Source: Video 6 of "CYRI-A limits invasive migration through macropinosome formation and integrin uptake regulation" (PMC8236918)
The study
The authors tag CYRI-A, a relative of the RAC1-binding protein CYRI-B, with an internal GFP (P16-GFP-CYRI-A) and film it in living cultured cells to examine its relation to actin and to macropinocytosis (bulk uptake of fluid from the medium).

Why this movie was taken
It is a drug test with 1 µM latrunculin A (LatA), which blocks actin polymerization. It has four clips with title labels, all Airyscan, 30 s per frame. Clip 1 (COS-7) and clip 2 (HEK293T) show GFP-CYRI-A in cyan and the actin marker LifeAct-RFP in magenta; clip 1 has three panels: cyan, magenta, merge. Clips 3 (COS-7) and 4 (HEK293T) are zooms with 0.2 mg/ml 70 kD dextran, a fluid-uptake marker, in the medium. The caption calls magenta LifeAct there too, but clip 4's label lists only CYRI-A and dextran and the medium is magenta, so magenta is probably dextran. Arrows are the authors'. The exact frame of LatA addition is not stated. Playback is 7 fps (clips 1-2) and 2 fps (clips 3-4). Scale bar 10 µm in clips 1 and 4.

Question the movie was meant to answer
Does CYRI-A's localization in the cell depend on actin?

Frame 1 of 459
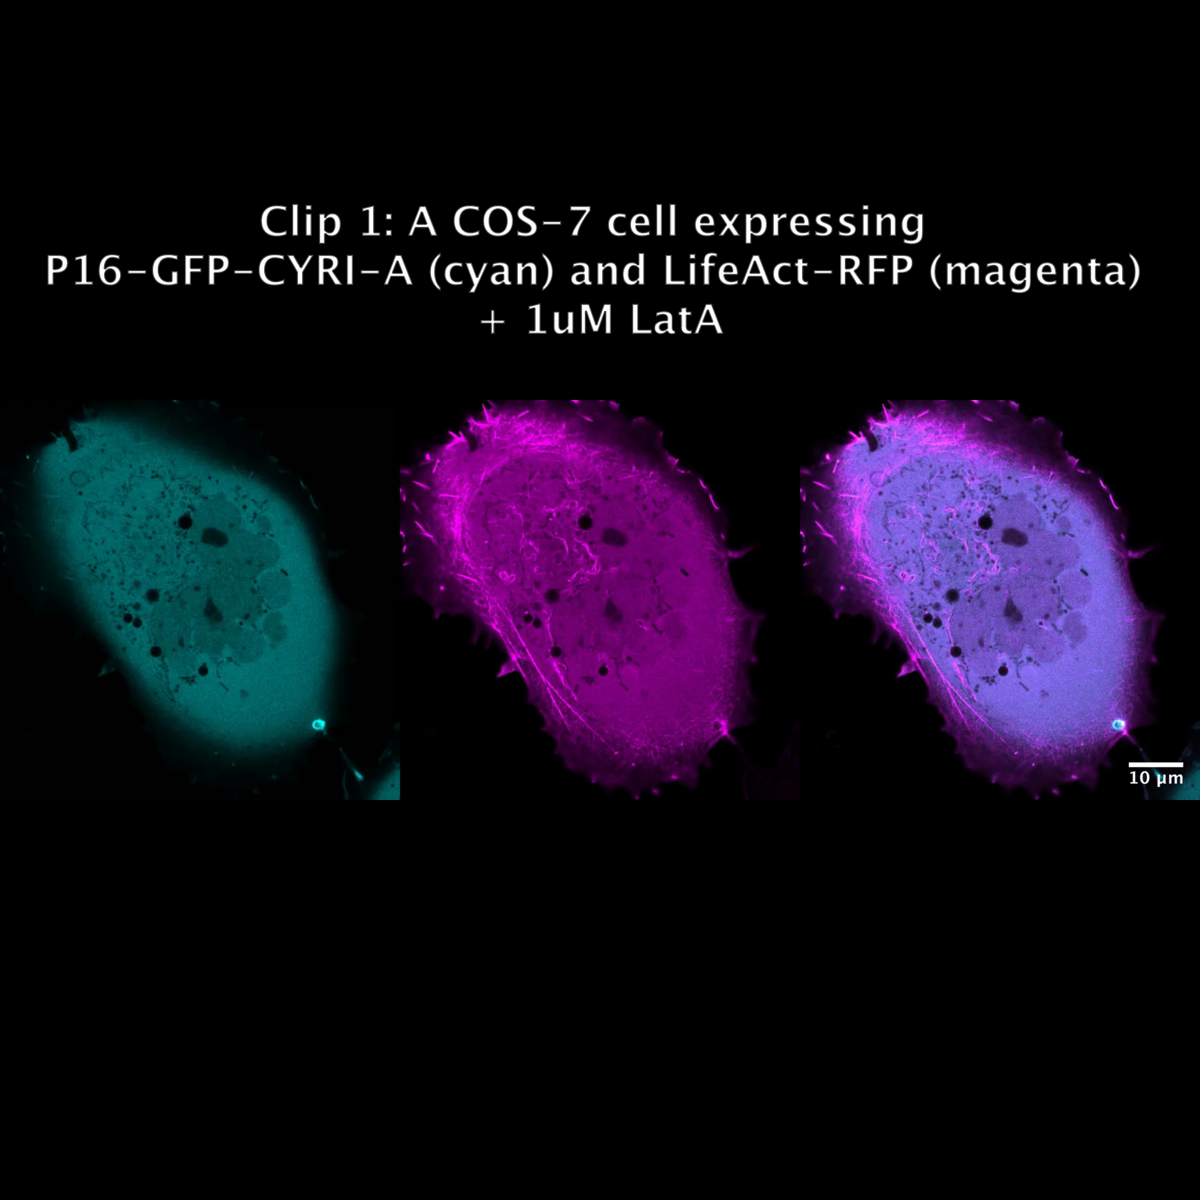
This COS-7 cell still has an intact actin skeleton, so LatA has either not been added or not yet acted. LifeAct marks long stress fibres along one flank, a dense meshwork at one end, spikes around the margin and curled filaments near the nucleus.

In normal cells, active RAC1 at the membrane switches on the Scar/WAVE complex, which drives Arp2/3 to build branched actin. That actin raises the ruffles and cups that close into macropinosomes. Other work indicates that CYRI proteins bind active RAC1 and restrain this signal, and that CYRI-A joins macropinosomes as they form. LatA binds actin monomers, so filaments that turn over cannot be replaced. The test is whether CYRI-A needs those filaments to reach or stay on membranes.

Most CYRI-A is now spread through the cytosol. It does not trace the stress fibres or spikes, and most of the round vesicles and other organelles appear as unlabelled gaps in it. The lobed nucleus is dimmer, with darker nucleoli. The exception is a CYRI-A-rich ring about 2 µm across at the cell margin, with some LifeAct beside it. It could be a macropinosome, but a thin process links it to a neighbouring CYRI-A-expressing cell, so it may be that neighbour's tip. One frame cannot decide.

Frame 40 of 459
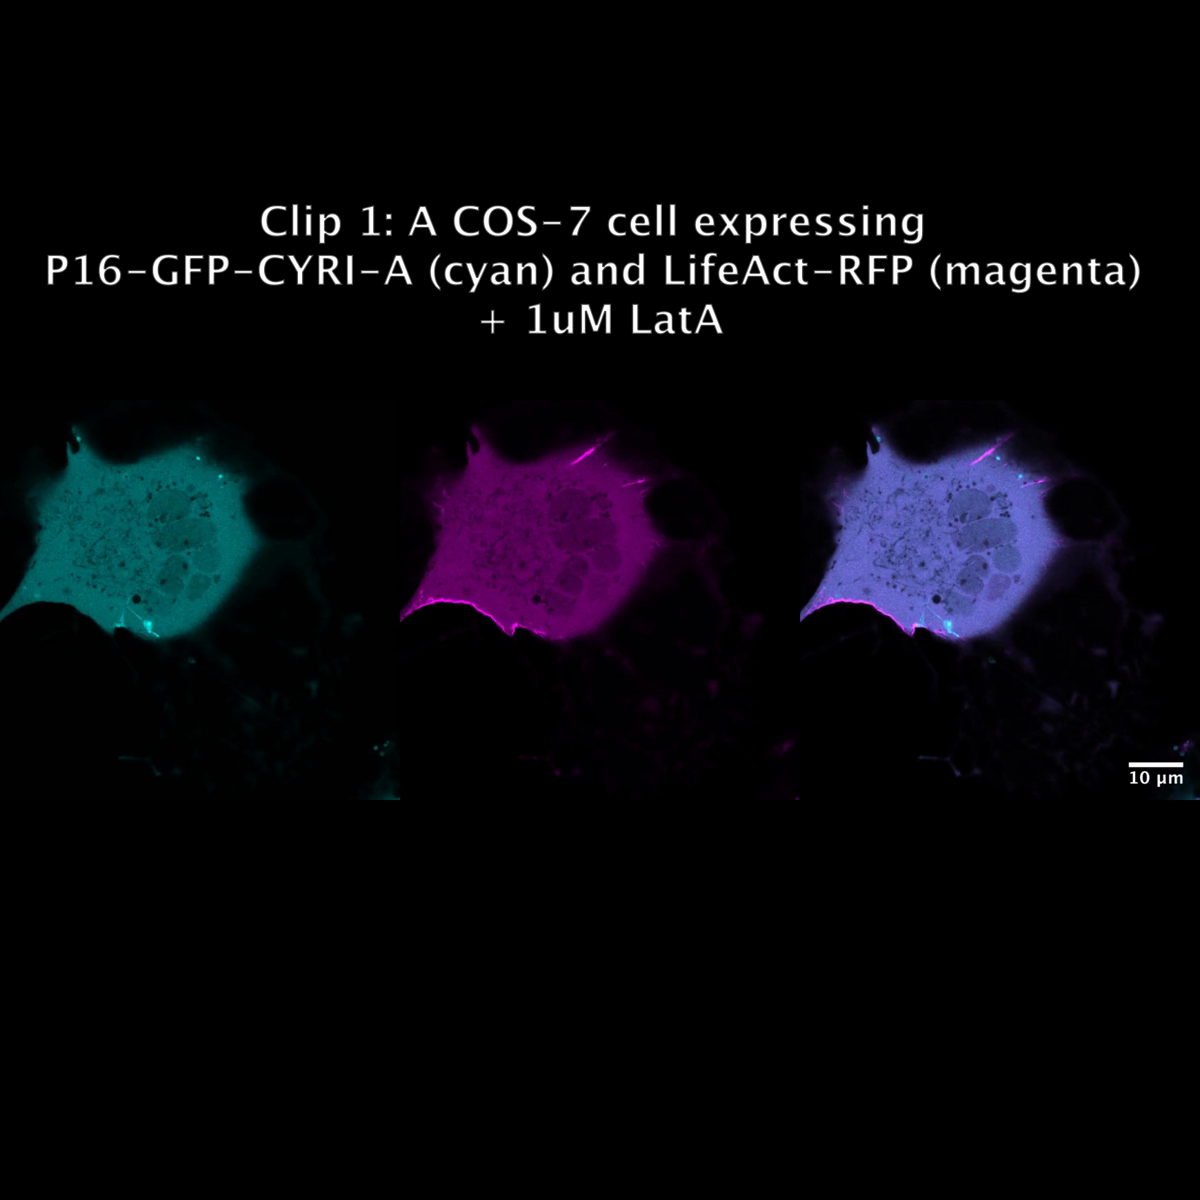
LatA has now dismantled most of this cell's actin, and the cell is collapsing inward. An on-screen label marks drug addition at frames 20–23, so frame 1 was before treatment. The marginal spikes and curled inner filaments are largely gone within a few frames, while stress fibres last longer, probably because bundled filaments turn over slowly. The cell's in-focus area then falls by about half, leaving faint remnants on the substrate. LifeAct is now mostly diffuse, apart from a cable along a concave edge and a few short bundles. Myosin pulling on the surviving bundles, with adhesions giving way, could explain the retraction.

CYRI-A keeps loading onto membrane meanwhile. A round CYRI-A vesicle appears near one flank at frame 26, swells to about 1.5 µm and fades over the next few frames; LifeAct on it is no brighter than in the cytosol, although thinning bundles lie nearby. From frame 36, smaller spots up to almost three times as bright as the cytosol light up near the opposite margin, mostly apart from the bundles. The marginal ring persists, grows a tail into the cell and moves inward with the retracting edge after the neighbour's process withdraws, so it is probably part of this cell or lodged in it. Its long life does not rule out a macropinosome: an untreated COS-7 cell in this study keeps a similar ring-and-tail structure at its margin for over ten minutes.

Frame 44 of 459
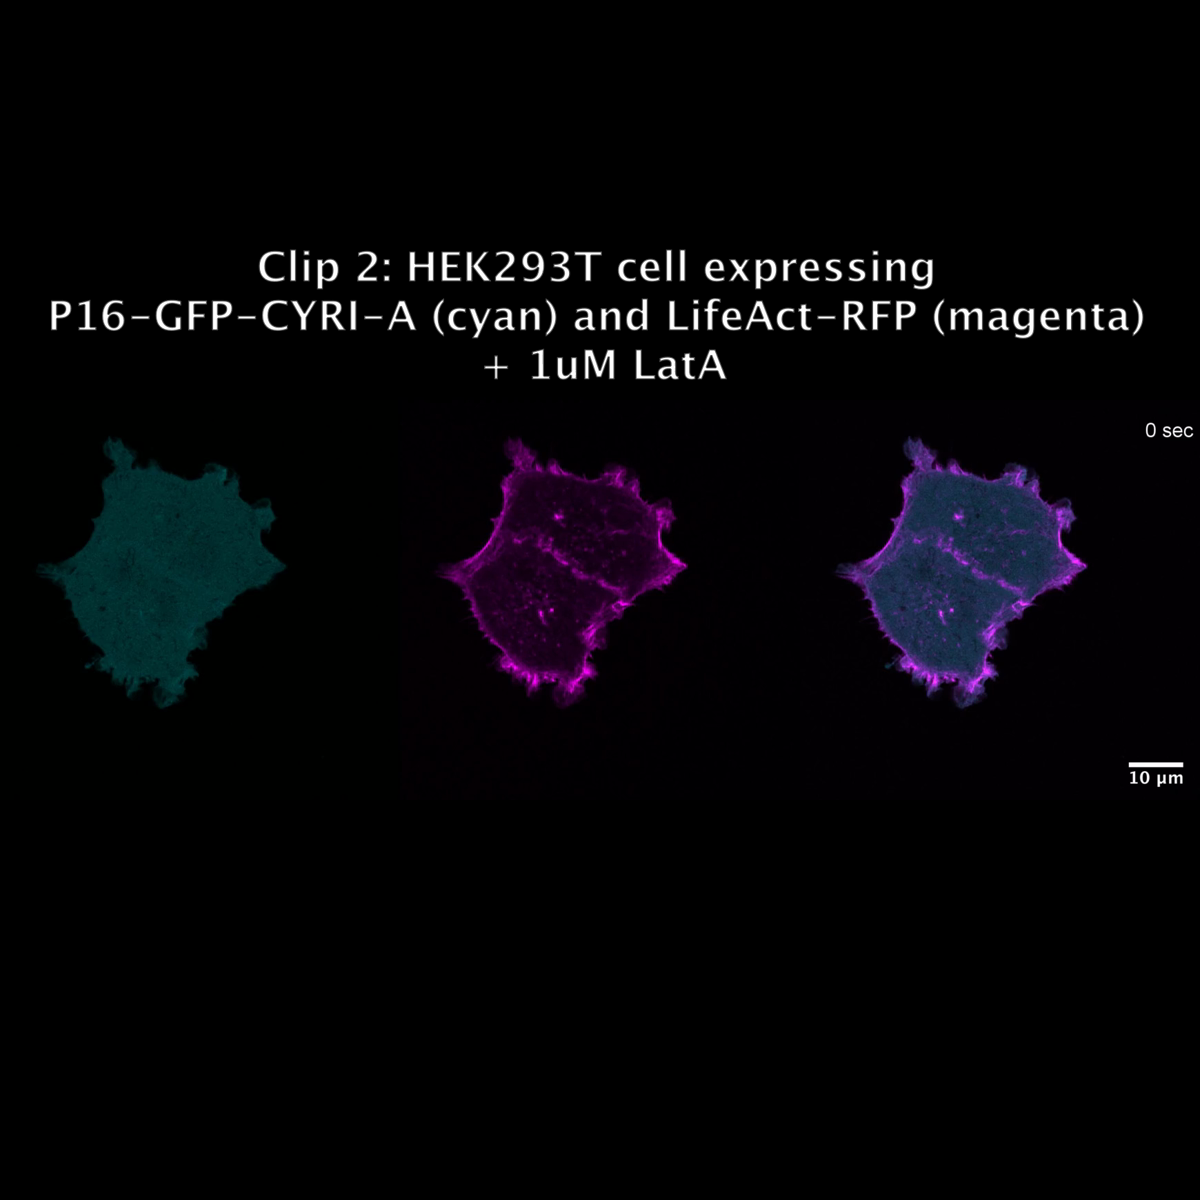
The movie now moves to untreated-looking HEK293T cells, at 0 s on their own clock, so the differences from the retracted COS-7 cell are not a recovery. Their actin is intact: LifeAct is concentrated in a cortical rim, in ruffles and short spikes around the margin, and in small internal spots and clumps, with little in the cytosol. Actin also lines a seam across the middle, probably the contact between two neighbouring cells, although the label says one cell. Unlike the COS-7 cell, they show few long stress fibres, so most visible actin is in ruffle and cortical networks, which usually turn over fast and should be sensitive to LatA.

CYRI-A is nearly uniform through the cytosol and extends into the ruffles. Only one ruffle carries a clearly brighter CYRI-A fold, about 1.6 times the cytosol; the seam and the internal actin spots show none. No bright CYRI-A vesicle or tubule stands out at this plane. Abundant actin alone therefore does not concentrate CYRI-A, but this is a single moment, and one fold already hints that ruffles can gather it.

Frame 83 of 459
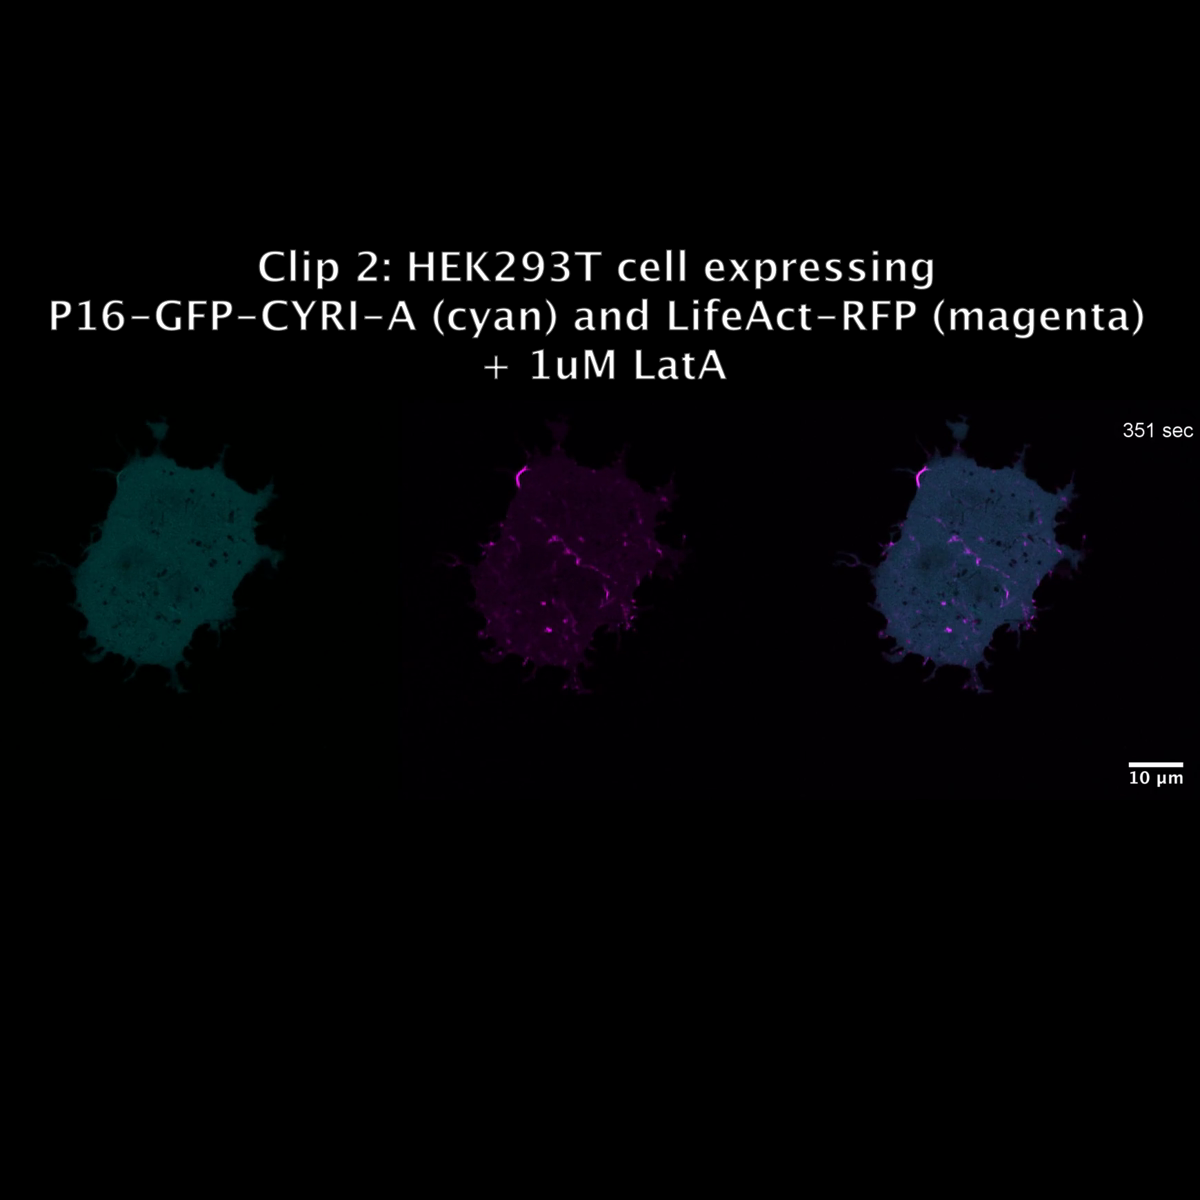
LatA has removed most of the HEK293T cells' cortical actin, yet CYRI-A still coats vesicles afterwards. By their clock, which advances 9 s per frame, the LifeAct rim and ruffles are intact at 171 s. At 180 s rounded lobes replace ruffles and the rim survives along one flank only; by 207 s the rim is no brighter than the interior, with diffuse signal and a few short bundles left. So sharp a step may hide a pause for adding the drug, but the loss fits fast-turnover networks starved of monomers. The cells stay spread, unlike the COS-7 cell, perhaps because they had fewer contractile stress fibres. Later a LifeAct arc, clumps and the seam stand out, so residual filaments are aggregating or focus has shifted.

Before the collapse, bright CYRI-A spots come and go in actin-rich ruffles in about half of the time points, four at once at 171 s. Afterwards a hollow CYRI-A ring about 1.5 µm across lights up at 225 s, a spot at 234 s, a short rod at 270 s and another ring-like body at 315 s, at two to three times the cytosol. LifeAct on them is no higher than in the cytosol. Each lasts one time point. Actin-built ruffles may therefore make recruitment stronger or more frequent, but visible actin is not required; finer filaments could remain.

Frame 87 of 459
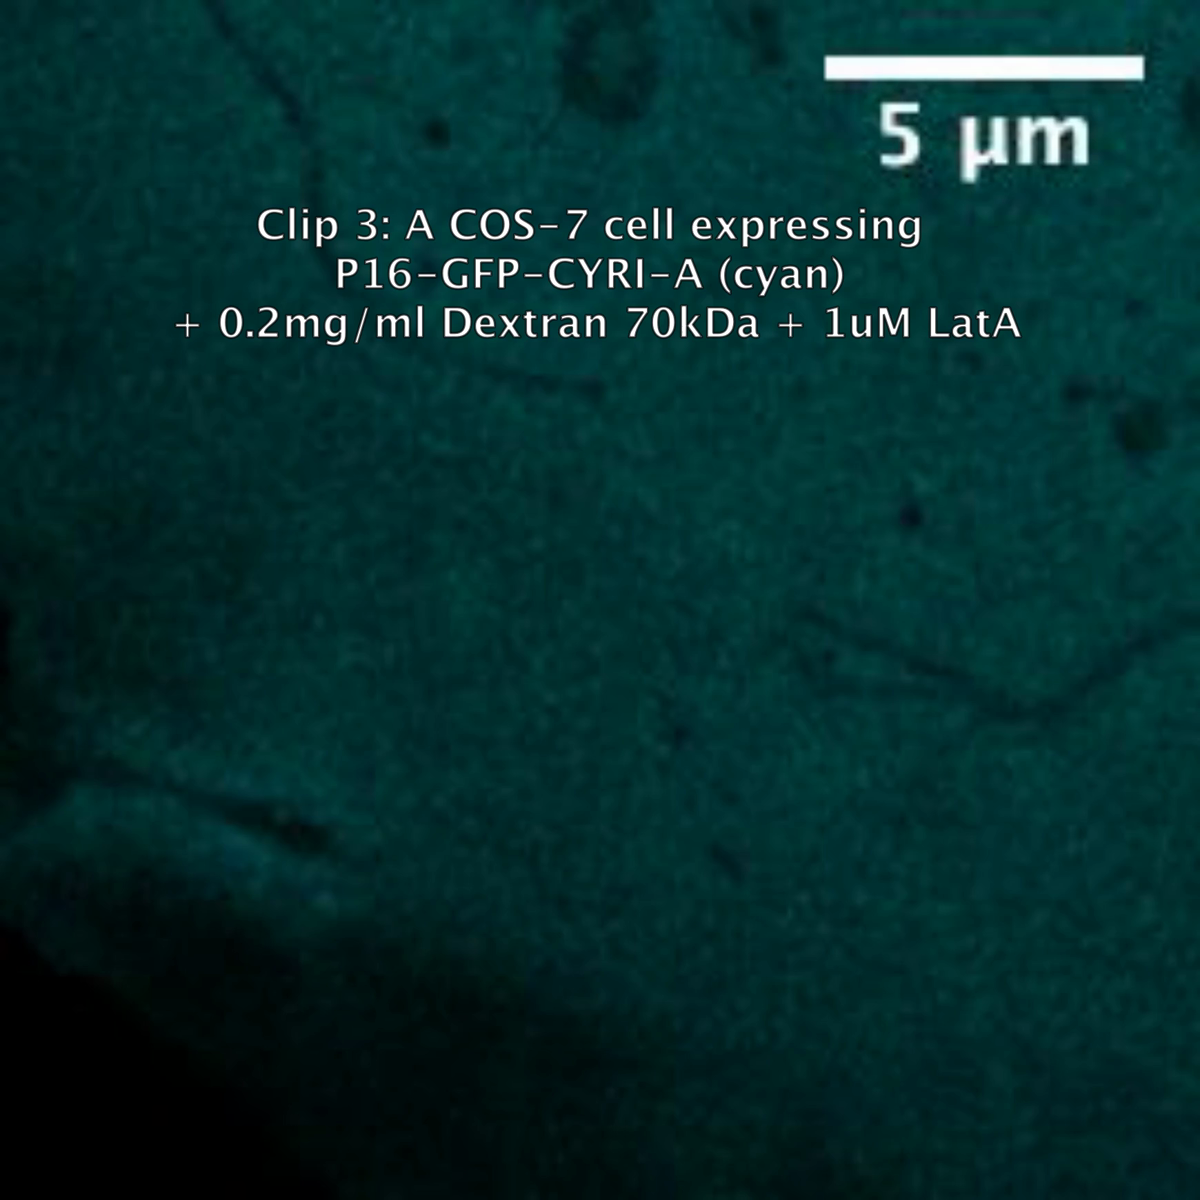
The movie now moves to a magnified margin of a COS-7 cell, so nothing here continues from the HEK293T cells. CYRI-A is again mostly cytosolic, and organelles exclude it: rounded gaps up to about 1.5 µm are probably vesicles, and long thin ones probably mitochondria. No CYRI-A-coated ring or tubule is present yet.

The one uneven place is near the cell edge, where a slightly brighter CYRI-A band flanks an unlabelled slit several micrometres long. This may be a membrane fold or ruffle enclosing a cleft. The band could reflect recruitment to that membrane or simply thicker cytoplasm.

The label lists dextran but not LifeAct, so the actin state cannot be read directly, nor whether LatA has acted. Dextran should instead show whether any later CYRI-A ring encloses swallowed fluid, which the earlier clips could not test. No dextran signal is evident yet, even in the medium beyond the edge.

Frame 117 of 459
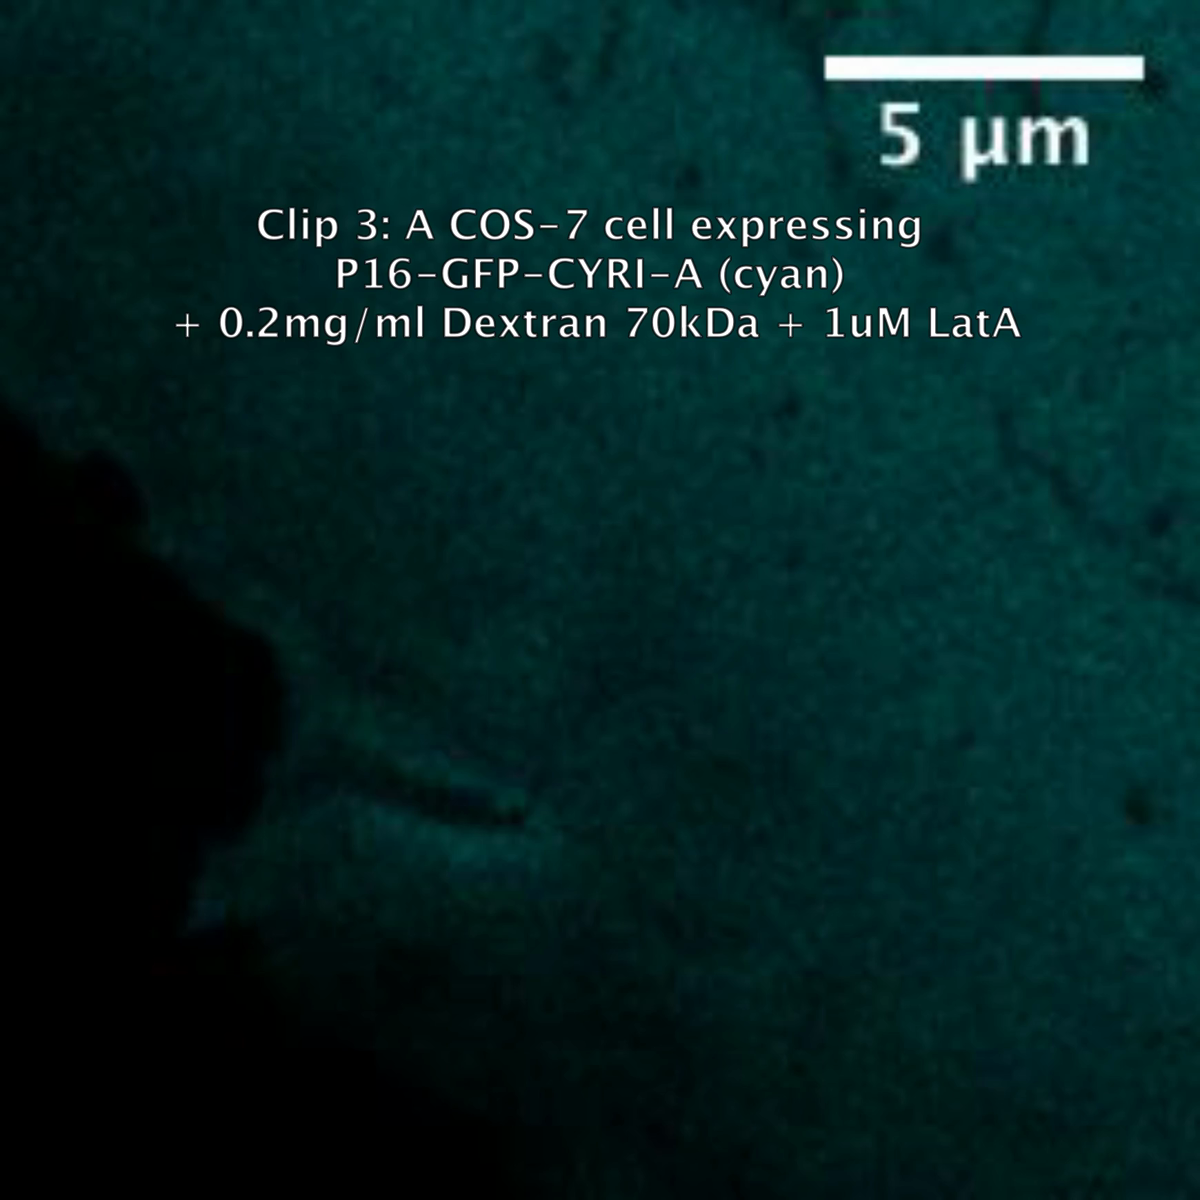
The CYRI-A-flanked slit persists at the COS-7 margin without visibly rounding up or pinching off a CYRI-A-coated vesicle. The margin and slit first jump by about 3 µm, but the cell interior moves by the same amount in the same step, so the field has shifted and the cell has not retracted. Afterwards the margin changes slowly, becoming concave between anchored-looking points, as membrane under tension does when protrusion is weak. That would fit LatA, but with no actin marker here it cannot be confirmed.

A faint CYRI-A band stays along both sides of the slit, so it belongs to that structure, probably a membrane fold. Whether CYRI-A binds this membrane or the cytoplasm is just thicker there remains open. Tiny specks at the slit's inner end late on are too faint to call vesicles. The slit shows no dextran signal, so fluid capture is unsupported. Elsewhere CYRI-A stays cytosolic, while the excluded organelles, including thread-like probable mitochondria, keep rearranging.

